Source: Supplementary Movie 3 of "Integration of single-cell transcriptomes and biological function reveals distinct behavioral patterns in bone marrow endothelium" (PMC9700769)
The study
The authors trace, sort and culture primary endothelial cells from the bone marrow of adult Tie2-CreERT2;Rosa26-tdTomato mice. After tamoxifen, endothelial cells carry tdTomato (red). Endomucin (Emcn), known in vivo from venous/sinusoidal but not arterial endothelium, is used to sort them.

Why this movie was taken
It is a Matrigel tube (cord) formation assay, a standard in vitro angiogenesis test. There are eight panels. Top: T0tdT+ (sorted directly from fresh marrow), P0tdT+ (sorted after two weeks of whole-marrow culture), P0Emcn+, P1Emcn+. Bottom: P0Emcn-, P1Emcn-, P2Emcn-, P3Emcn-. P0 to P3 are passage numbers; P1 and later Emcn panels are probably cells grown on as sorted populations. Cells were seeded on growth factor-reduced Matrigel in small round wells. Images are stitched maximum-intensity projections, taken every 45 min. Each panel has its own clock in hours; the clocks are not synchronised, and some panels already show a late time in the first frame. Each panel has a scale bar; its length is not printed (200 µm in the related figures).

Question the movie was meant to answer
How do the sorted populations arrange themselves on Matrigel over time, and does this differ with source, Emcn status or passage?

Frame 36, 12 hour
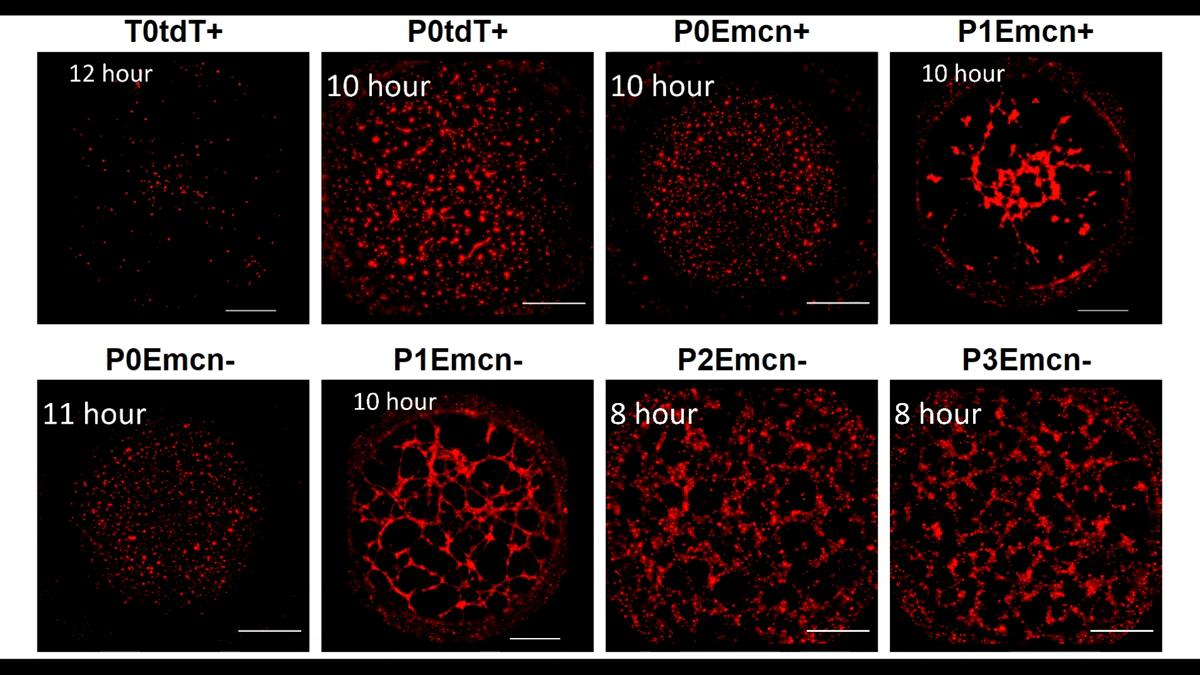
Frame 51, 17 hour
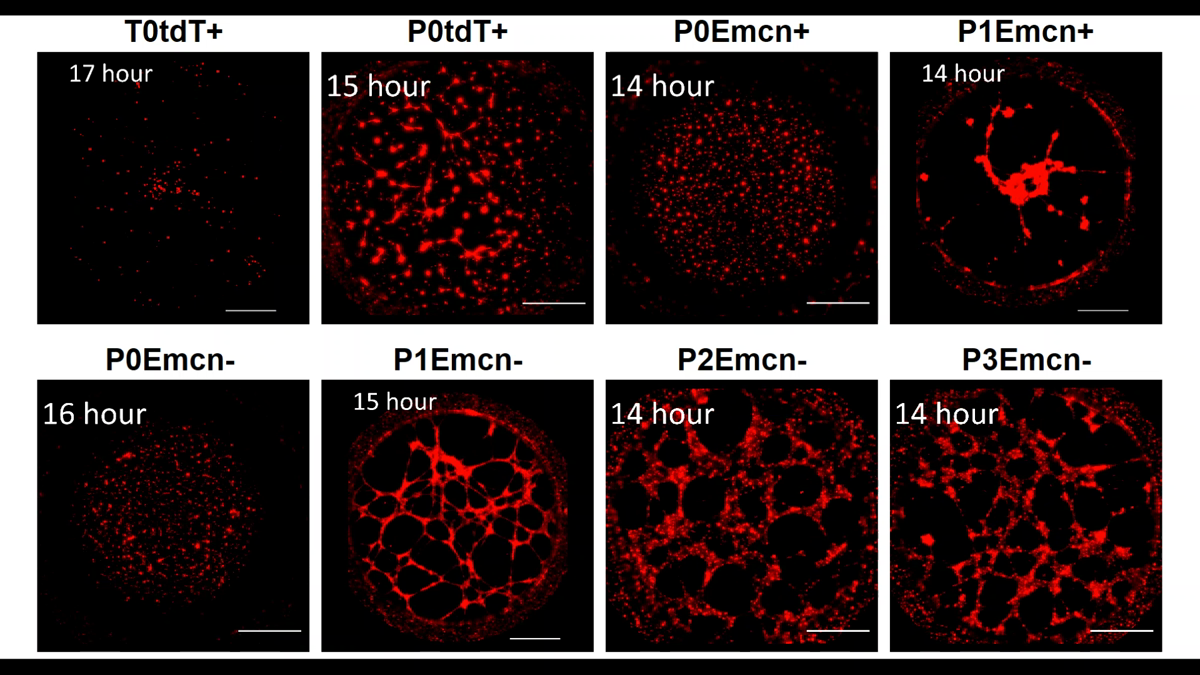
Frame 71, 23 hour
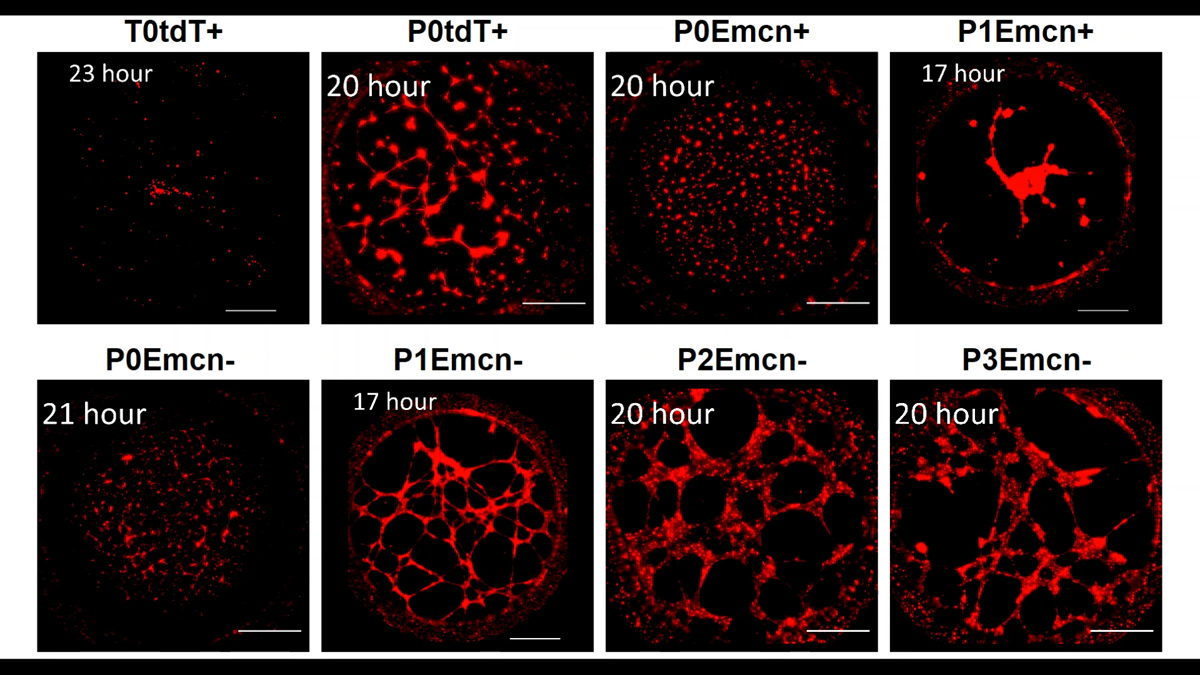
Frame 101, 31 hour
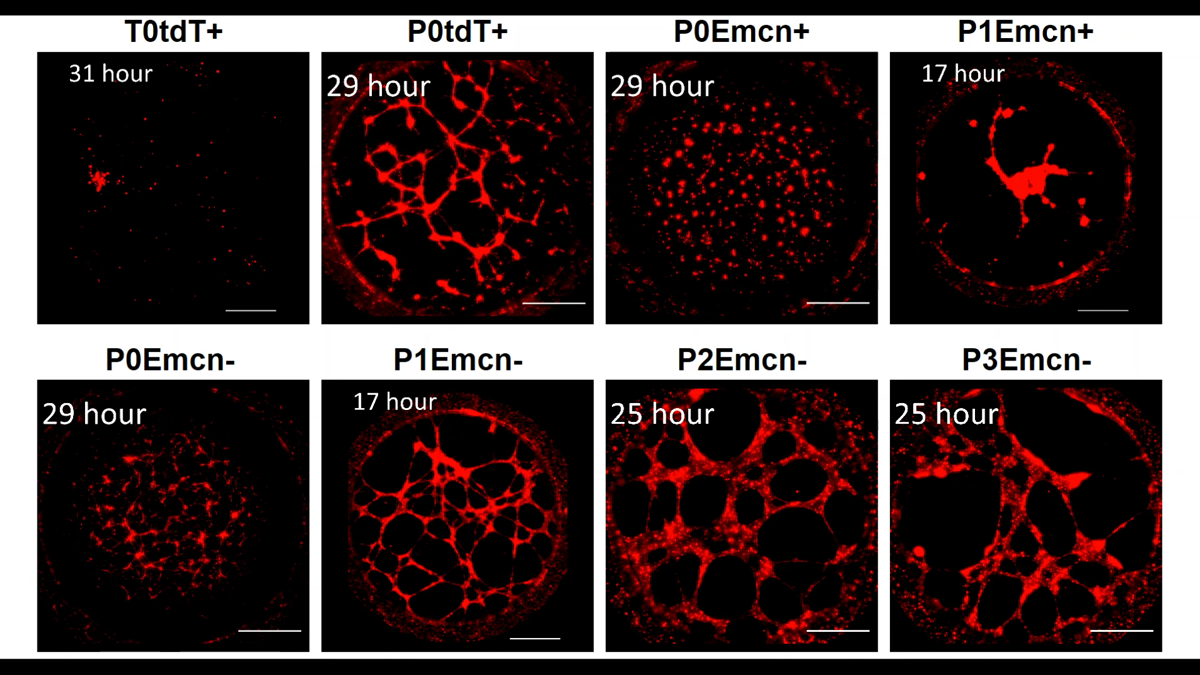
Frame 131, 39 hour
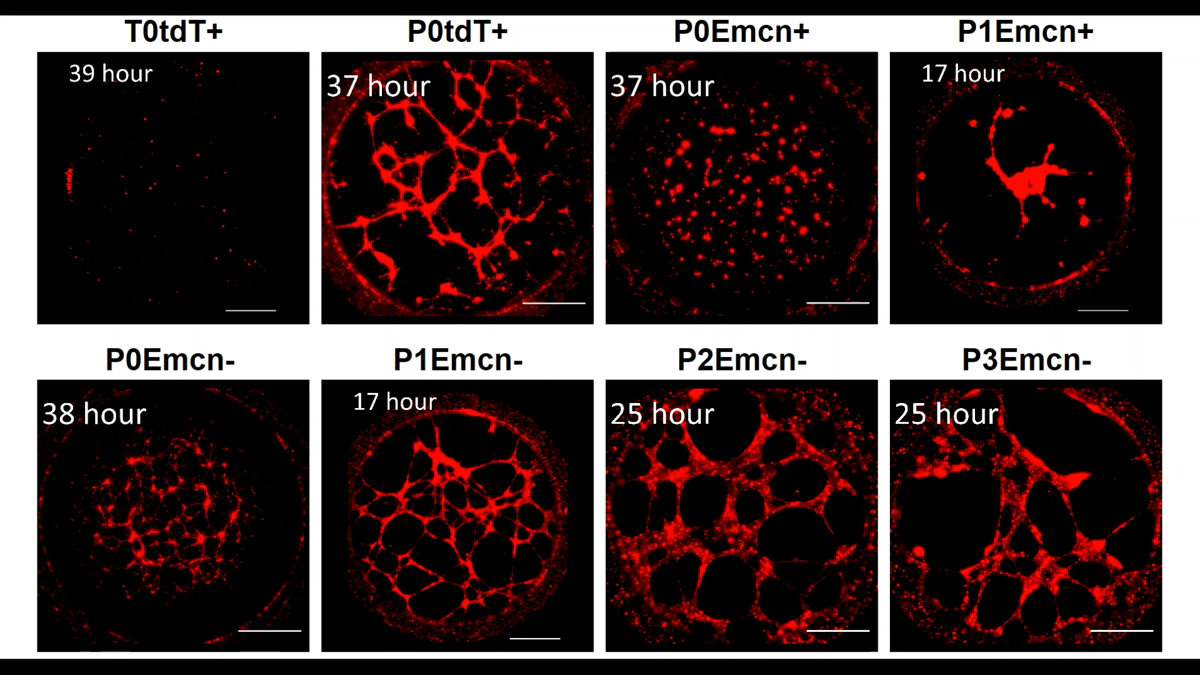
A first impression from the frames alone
Freshly sorted cells converge along radial streaks, then the cluster travels to the well edge and flattens into a band while its neighbours stay put. Seen: at 9-17 h the central T0tdT+ cells lie in loose radial streaks and gather into one cluster. From about 23 to 35 h this cluster moves to one side and ends as a narrow band lying along the edge, where it stays to 41 h. Many outer single cells keep their positions, so simple stage drift cannot explain the movement. Inference: this sparse population that builds no network may still move collectively over a long distance, with the band being spreading along the wall. Equally plausible are a poorly anchored clump sliding on a sloped gel, or a local flap of gel contracting and peeling. The order (radial convergence, then one-way travel, then arrest) is not explained by the background.

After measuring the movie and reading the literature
Sparse marrow vessel cells clump, then travel wallward
In one filmed well, vessel-lining cells sorted straight from mouse bone marrow build no network on gel, yet cells from the middle gather into one clump that moves about 1.7 mm to the well edge in roughly nine hours while most outlying cells stay still; what drives the trip cannot be read from the movie.

What cannot be settled comes first: there are no beads, gel images, depth data or plate rotation, so what moves the clump is untested. The motion itself is clear, in one filmed well.

Freshly sorted marrow endothelial cells are described as unable to form structures on Matrigel. Yet between about 4 and 17 h, 39 of 126 tracked cells move over 6 px, and 36 of those 39 head for one common point near the middle of the well (leave-one-out median cosine 0.961; random 99% 0.50). Two head away. Inward speed rises with distance to about 0.9 mm, then falls. Not everything is carried: 17 of 56 tracks inside 60 px stay put.

The clump then pauses and leaves. Between frames 81 and 111 it covers 84 px, about 1.7 mm in 9 h if the unlabelled bar is 1 mm, in uneven steps, and stops at the edge of the cell field. The largest step comes with a shape change and may be partly rearrangement; afterwards shape is largely kept. Static landmarks drift no more than 0.21 px (n = 22). On arrival it narrows while its length along the wall hardly changes, and intensity halves: more like a clump turned edge-on, or partly out of range, than one spreading.

My preferred reading, about 45%, is mechanical: traction gathers cells, anchorage fails, and the clump is pulled or slides to the wall. Endothelial traction displaces Matrigel (PMC6327038), and meniscus pools cells (PMC4263020). Average speed of 190 um/h speaks against ordinary crawling. Against a moving gel layer, at least 6 cells in the corridor do not move. Against a single release, a few cells follow later. Passive pooling and sliding (25%) and active migration (15%) remain open.

Fig 2c shows the same order in stills: streak, clump, thin edge band. Its dots do not match the movie above chance while controls do, so it appears to be a second well; the other wells of its n = 4 are unseen. Fig 6 and Supplementary Fig 5 show only cultured cells.

None of the other 7 panels shifts its centroid by more than 10 px, against about 45 px here. But signal covers 1.5% of this panel and 6.7-31% of the others, so low density may explain the difference rather than cell source.

Verdict: real, pictured but undescribed in the source, probably a variant of known matrix traction and cell pooling. Its use is as a caution: 'no structures' hides a clump lost to the wall. Beads plus a rotated slide, at matched density, would decide.

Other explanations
1. Passive pooling in a meniscus dip, then sliding under gravity, tilt or convection, no traction: about 25%. For: central sink, sparse round cells, one-way travel. Against: gathering takes many hours; the clump leaves the presumed low point; similar cells stay put. Plate tilt not testable.
2. Active collective migration: about 15%. For: same order in an apparent second well; followers on the same path. Against: average speed, largely kept shape, no lengthening along the wall. No test of activity is possible here.
3. Large gel flap peeling: about 7%. For: edge-on band. Against: static cells in the zone (17 of 56) and corridor (6 or more).
4. Motile tdTomato+ non-endothelial contaminants: about 3%. Against: sorted CD45-Ter119-; untested in the well.
5. Other or mixed, including death and detachment of a clump: about 5%. Viability not shown.
Stage drift or stitching: excluded (22 landmarks, 0.21 px or less).
Separate confound: cell density. At frame 16 signal covers 1.5% of the T0tdT+ panel and 6.7-31% of the other seven, so the absence there cannot be assigned to cell source.

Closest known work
Nearest opened outside paper: PMC6327038 (passages read). Same: endothelial cells gather on soft Matrigel and permanently displace embedded beads. Differs: networks form; no whole clump transferred to a wall in the passages read.
Nearest picture: PMC9700769 (source, opened), Fig 2c, same order without description.
PMC4263020 (opened): gel meniscus causes cell pooling; no travel to the edge.
PMC9600603 (opened): mentions gel contraction by endothelial cells; no clump travel found.
PMC4499882 (abstract only): cohorts pull themselves through 3D collagen; different cells and matrix.
Left as new: the measured sequence (gathering, pause, transfer to wall, edge-on arrest) for sparse fresh marrow endothelium. Nine searches of titles and abstracts found no report of it; full texts were not searched, so this is weak evidence of absence.

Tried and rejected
Stage drift. Fig 2c being the same well (no match above chance; a check gave no output). Spreading along the wall (length nearly unchanged). Whole-gel peeling (static cells). Lenient first null for convergence replaced by a leave-one-out sink. Source effect in the other panels not separable from density. A check failed on an import; the automatic scale-bar measure in a check returned panel limits and was replaced; blob following before frame 46 jumps between cell groups and is not used; the circle fit in a check followed only some wall cells and is not used. Corrected from the first version: distance 1.8 to 1.7 mm, 'steady' travel to uneven, eight searches to nine.

